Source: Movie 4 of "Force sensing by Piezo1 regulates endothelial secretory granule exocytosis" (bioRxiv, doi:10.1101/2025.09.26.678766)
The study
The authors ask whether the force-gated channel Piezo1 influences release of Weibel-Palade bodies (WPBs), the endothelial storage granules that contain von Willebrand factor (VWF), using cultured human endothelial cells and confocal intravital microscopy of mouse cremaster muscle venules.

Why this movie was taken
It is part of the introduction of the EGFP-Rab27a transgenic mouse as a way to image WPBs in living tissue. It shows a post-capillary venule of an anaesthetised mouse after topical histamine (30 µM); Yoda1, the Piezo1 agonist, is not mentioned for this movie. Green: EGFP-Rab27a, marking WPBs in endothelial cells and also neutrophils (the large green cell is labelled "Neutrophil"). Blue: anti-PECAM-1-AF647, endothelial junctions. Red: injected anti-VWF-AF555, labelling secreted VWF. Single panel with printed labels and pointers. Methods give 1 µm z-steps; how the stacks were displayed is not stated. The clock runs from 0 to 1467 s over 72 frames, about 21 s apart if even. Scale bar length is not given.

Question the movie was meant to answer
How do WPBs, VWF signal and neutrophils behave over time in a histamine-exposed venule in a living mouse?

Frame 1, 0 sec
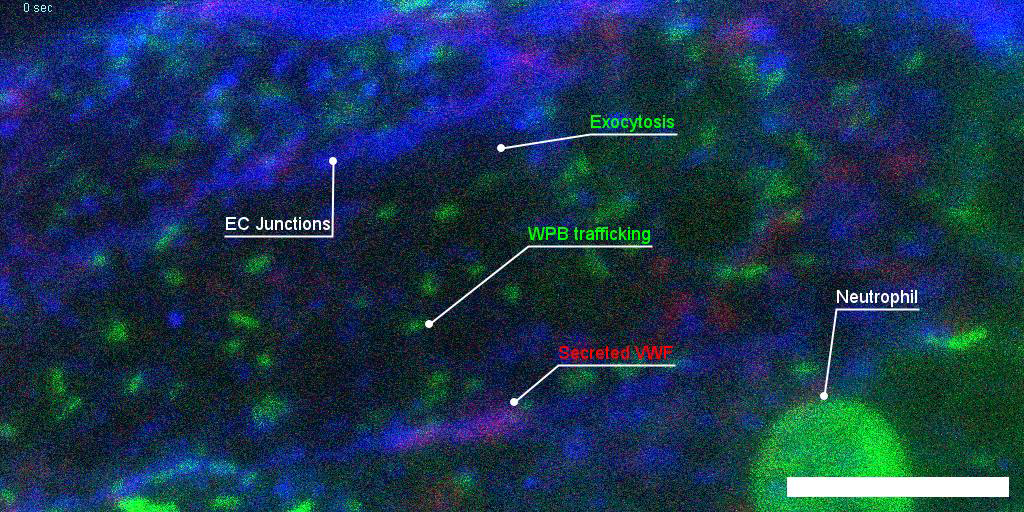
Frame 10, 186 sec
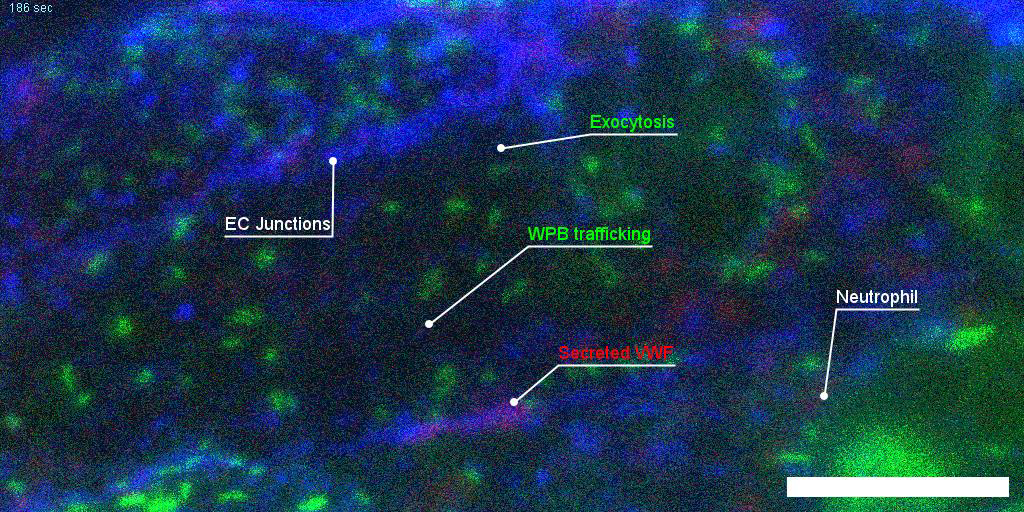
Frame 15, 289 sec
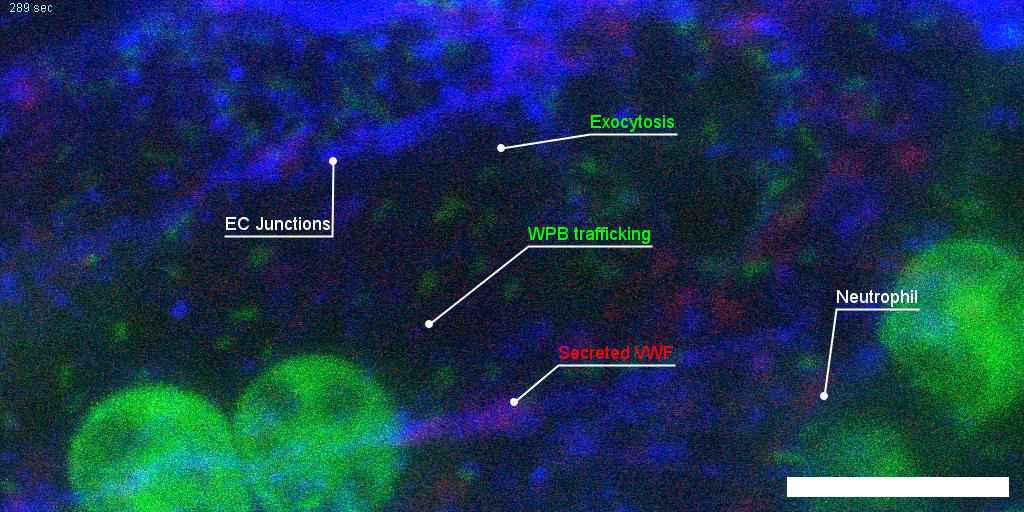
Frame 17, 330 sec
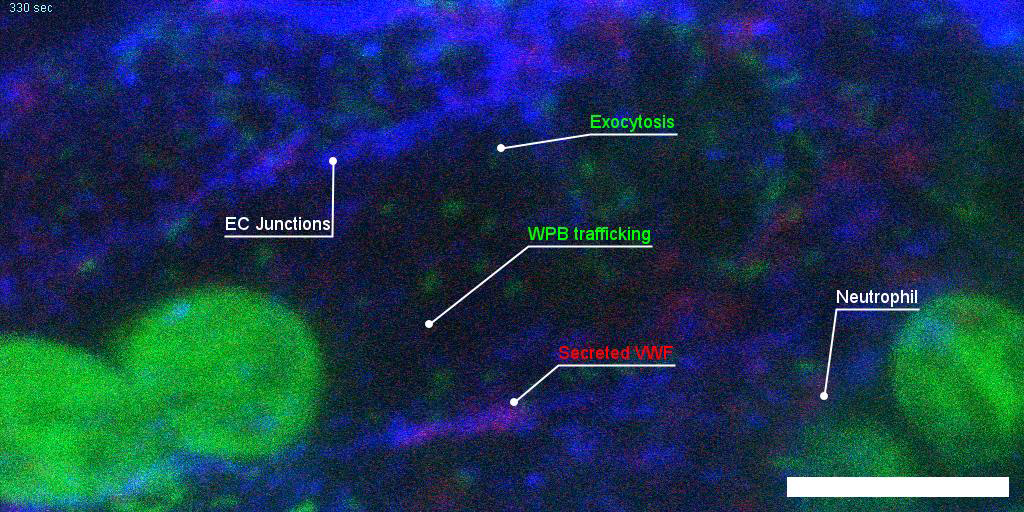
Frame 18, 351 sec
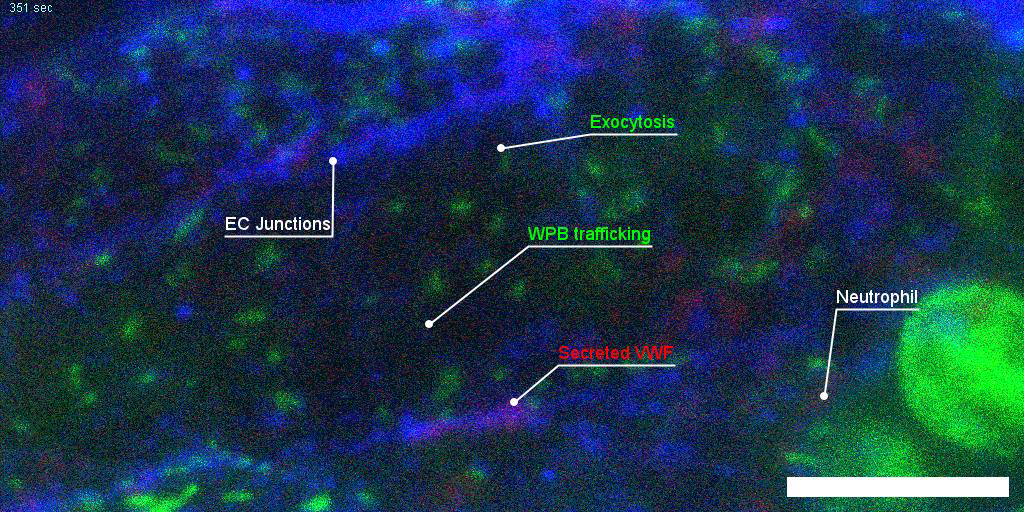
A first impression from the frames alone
An unlabelled WPB creeps slowly and persistently for about 20 minutes and ends beside another WPB. My notes treated the WPBs around the labelled run as stationary. In the close-ups, this granule starts directly below the rod at 0-186 s and is progressively farther from it at 413, 496, 578, 785-826 and 1136 s. By 1364 s it sits beside another WPB, near where a very faint spot was seen earlier. Its displacement relative to the rod is roughly 0.4 neutrophil diameter, by eye. That is about ten times slower than the labelled run (0.7 diameter in about 165 s), and it never clearly reverses. Larger neighbours shift much less, so tissue drift does not explain it. The movie may therefore contain a second mode of WPB transport in vivo: slow directed creep, perhaps actin- or cortex-driven or a movement of the organelle to which the granule is anchored. The approach to the faint spot could be clustering before compound fusion, which is a guess.

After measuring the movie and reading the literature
A storage granule creeps steadily for 23 minutes
In a vessel-lining cell of one living mouse exposed to histamine, one small storage granule crept about 3 micrometres in a nearly straight line over about 23 minutes, roughly ten times slower than the granule the authors pointed out, and stopped beside another granule; what moved it is unknown.

Weibel-Palade bodies (WPBs) in cultured endothelium run along microtubules or sit caged by cortical actin (PMC4760305). The source preprint says that in venules they hardly move, apart from a few long-range movements after histamine in this movie, possibly along microtubules. The first reader claimed that an unlabelled granule creeps.

Tests that are missing come first. No z data, inhibitor, cytoskeletal marker or faster sampling exists, and local non-rigid registration was not completed. The search for a repeat in Movie 3 is inconclusive. So the motion is seen; its cause is not tested.

The motion is clear. After alignment on the VWF patch, 1 of 13 individually tracked WPBs travels from below the rod to a faint WPB present from the start. Relative to neighbours it moves 72 px, about 3 um if a neutrophil is 7-8 um wide. Position is linear in time (R2 0.98), and 28 of 28 ten-frame steps are forward. The MSD exponent is 2.0 and the kymograph is a single band. Speed rises from 1.7 to 4.8 px/min, then falls to about zero 8 px from the faint WPB. The labelled run is roughly eleven times faster, by eye.

Ten of twelve neighbours stay within 6 px. Against this, displacement also correlates with late x-drift (-0.85 overall; -0.32 in frames 1-46, against 0.98 with time), and two neighbours shift 12 and 18 px. I judge drift or warping unlikely, not excluded.

Carriage by a slowly moving cytoskeletal structure fits best (about 50%). Often-paused microtubule transport remains possible. So does a surface particle moved by neutrophils: average progress across detection gaps matches clear frames, but two gaps are about twice as fast and another shows none. Stopping beside another WPB is one event; the spots are barely resolved, and fusion is a guess.

The contrast with stationary neighbours needs softening. In the survey 10 of 101 spots moved over 25 px, and 3 of 4 checked by kymograph show slow bands, one with a possible hand-over. In Movie 3, 93 spots moved a median 1.4 px; synthetic creepers came back too small (4.2-5.2 px), and 8 of 93 real spots reach that range, so no repeat or absence is established.

The paper mentions long-range movement generally; Fig. 4 and the supplement text show no slow track. Fig. 5 and the images of S3 and S4 were not viewed. Directed WPB motion is known; what is left as new is one measured slow case in vivo.

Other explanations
1. Ordinary microtubule transport, slow or often paused: about 25%. It is the authors' suggestion for the movie; no runs or reversals appear at 21 s sampling, but finer ones would be missed. 
2. A particle on the cell surface pushed downstream by flow or crawling neutrophils: about 12%. Not excluded. Direction is roughly that of the neutrophils. Mean progress across detection gaps (1.14 px/frame) is near that in consecutive frames (0.95), but single gaps differ: 9.0 px over frames 23-27 and 6.9 px over 35-38 (about 2.3 px/frame), yet about 0 over 13-18. Neutrophil cover itself was not measured. Brightness is like other WPBs. 
3. Drift, rotation, parallax or local warping: about 8%. Neighbours on several sides stay within 6 px and time explains the motion better than drift, but late drift correlates with it (-0.85) and non-rigid registration was not completed. 
4. Two granules fading in and out of depth: about 5%. One continuous kymograph band, gaps at most 3 frames; no z data. 
5. Local cytoplasmic flow or cell remodelling: part of the best reading. The rod (6 px) and its right-hand neighbour (12 px) shift the same way, so it may add up to about 15%. 
6. Targeted clustering before compound fusion: cannot tell from one arrival.

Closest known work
Nearest: PMC4760305 Conte 2016 (opened, passages): HUVEC WPBs tracked, motion classed by MSD exponent (directed >=1.2), long-range runs abolished by nocodazole, MyRIP-actin binding restricting movement. Same organelle, same analysis, directed motion known. Left as new: one case in a living venule, at a few nm/s for about 23 min; slow creep does not appear in the passages read. 
10.1101/2025.09.26.678766 (source, opened): same movie; WPBs mostly still, few long-range movements, unmeasured. 
PMC6605797 Miteva 2019 (opened, passages): 30 uM histamine gathers a WPB subset at the MTOC by dynein within 10 min in HUVEC; same stimulus, but cultured cells and another end point. 
PMC12222149 and PMC8717947, reviews (opened, passages): microtubule transport, then cortical actin anchoring. 
PMC13015778 (opened, one passage; abstract): organelles co-moving with microtubules, a possible mechanism. 
PMC7359353 (not opened; abstract): Rab27a, SPIRE and myosin Va in melanosome transport. 
Manneville 2003 was not available to read.

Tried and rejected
Whole-tissue drift as the sole cause (neighbours and regression) and depth hand-over were tested and are unlikely. Neutrophil dragging was tested only through detection gaps, with mixed results. VWF on the granule: red excess 4.1, as in three other WPBs (2.9-5.5), so no sign of secretion. The affine fit crashed and was not completed. First survey: 12 of 104 spots over 25 px, many in crowded areas; stricter survey: 10 of 101. The largest Movie 3 movers of a check lay in neutrophil areas and were dropped. Fusion with the faint WPB is not shown.

